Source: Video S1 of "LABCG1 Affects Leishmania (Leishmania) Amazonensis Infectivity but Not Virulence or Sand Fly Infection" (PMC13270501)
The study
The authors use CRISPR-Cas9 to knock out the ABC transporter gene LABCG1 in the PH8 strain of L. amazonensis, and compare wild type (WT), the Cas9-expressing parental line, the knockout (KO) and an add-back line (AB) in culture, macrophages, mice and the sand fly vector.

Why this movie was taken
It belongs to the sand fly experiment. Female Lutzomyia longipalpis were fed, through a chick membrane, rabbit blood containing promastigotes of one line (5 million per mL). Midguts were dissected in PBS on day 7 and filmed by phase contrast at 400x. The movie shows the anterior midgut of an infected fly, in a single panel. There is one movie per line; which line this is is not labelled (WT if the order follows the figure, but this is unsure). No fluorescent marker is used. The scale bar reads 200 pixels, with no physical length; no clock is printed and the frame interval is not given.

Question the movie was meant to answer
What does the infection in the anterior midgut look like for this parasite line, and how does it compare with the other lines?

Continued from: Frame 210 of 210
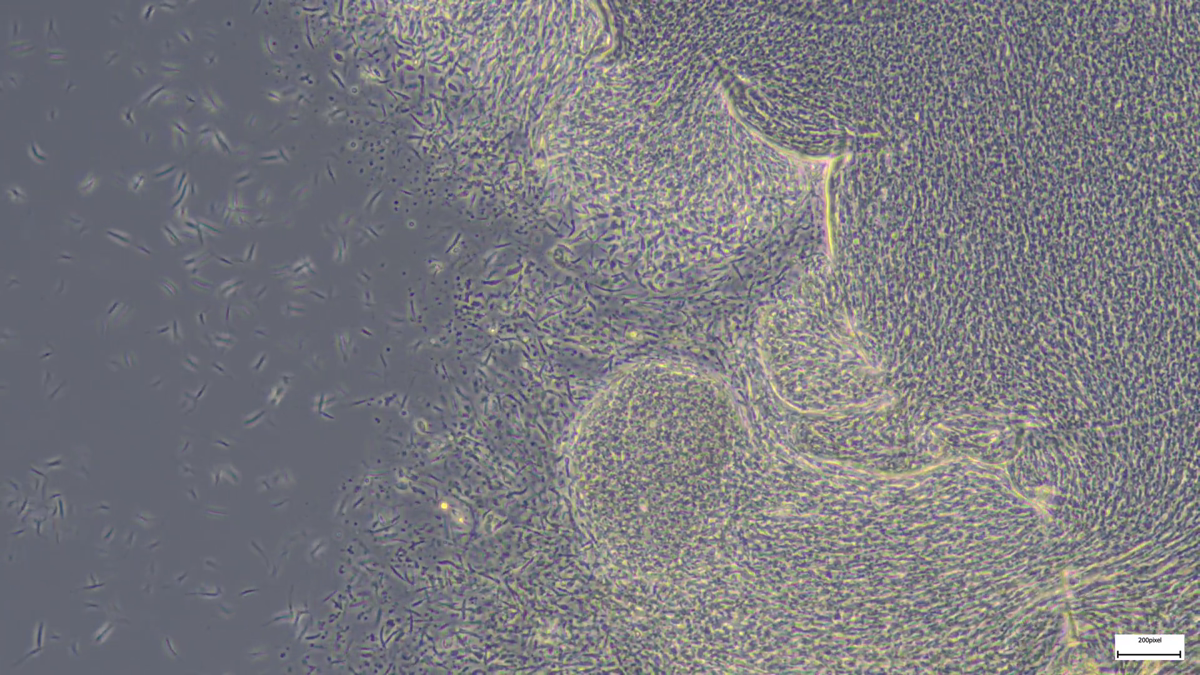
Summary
*Leishmania* promastigotes multiply in the sand fly blood meal, then move forward. In the anterior gut, in other studies, they form a gel-embedded plug and some become infective metacyclics [PMC2675784]. Here, on day 7, a dense population already fills the tissue at frame 1: packed cells lie parallel in curving streams, with stippled rounded lobes and a loose fringe in the surrounding fluid. No real times can be given, because the frame interval is unknown.

From frames 1 to 210, free parasites appear, vanish and reorient individually, as swimmers would, while others stay anchored. Some travel slowly along their own axis, both outward and toward the mass, and one moving inward has a thin filament at its front, probably the flagellum (frames 62–107). Contacts form, slide and separate (about frames 107–210), and one bending cell slides past a granule clump (about 157–208).

The mass stays cohesive but creeps outward at a nearly steady rate from the first frames. By frame 210 the round lobe has moved about one body length, the fringe about one and a half to two, and a granule at the mouth of the gap between the lobes about three, while the upright ridge behind them and a crossed pair far out stay fixed. Packed cells keep their neighbours as they go. This suggests weak outflow or spreading after dissection.

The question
The movie answers the question partly. For this line, it clearly shows a very heavy, live anterior infection: parasites are packed almost edge to edge in every frame, with continuing motility beside the mass. Whatever its genotype, this line survived to day 7 and was abundant in this fly's anterior midgut. In other work, wild-type PH8 also establishes heavy infections reaching the stomodeal valve of this fly by days 5–6 [PMC5732482].

The comparison is only touched on. The three companion movies, also unlabelled, likewise show densely packed promastigotes. If there is one movie per line, every line, the knockout included, reached a dense infection in at least one fly, with no obvious loss of colonisation. With one fly per movie, no parasite counts, no way to identify metacyclics and no direct view of gel, smaller differences and the identity of this line remain open. A WT identity would fit the probable movie order, but heavy infection cannot confirm it.

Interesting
1. Packed parasites align with the direction in which the mass creeps: the local cell axis and the local movement differ by a median of about 17 degrees, against about 44 expected by chance. Outflow through the narrow path between the ridges could align elongated cells, or crowding along the gut wall could align them first and guide the flow. The match is clear; which comes first is not. Filming intact guts before and after opening, with live and immobilised parasites, would test it.

2. The lobes and fringe creep outward while the upright ridge stays fixed (frames 1–210). A cohesive gel may be relaxing or dissolving in the saline, fluid may be draining, or cell activity may be pushing. Creep is weaker in the companion movies, so preparation may matter more than genotype. I am confident of the movement but not of its source. Particle tracking with immobilised parasites, plus proteophosphoglycan and gut-wall staining, would separate these.

3. Some fringe parasites radiate from one point and largely hold from first to last frame, while a tight group in the fluid assembles from arriving cells and comes apart again (about frames 119–157). The first could be rosette-like adhesion, or shared gel or glass contact. Confidence is low to moderate. High-speed, three-dimensional imaging on non-stick glass, with flagellar and DNA markers, would distinguish adhesion, overlap and division.

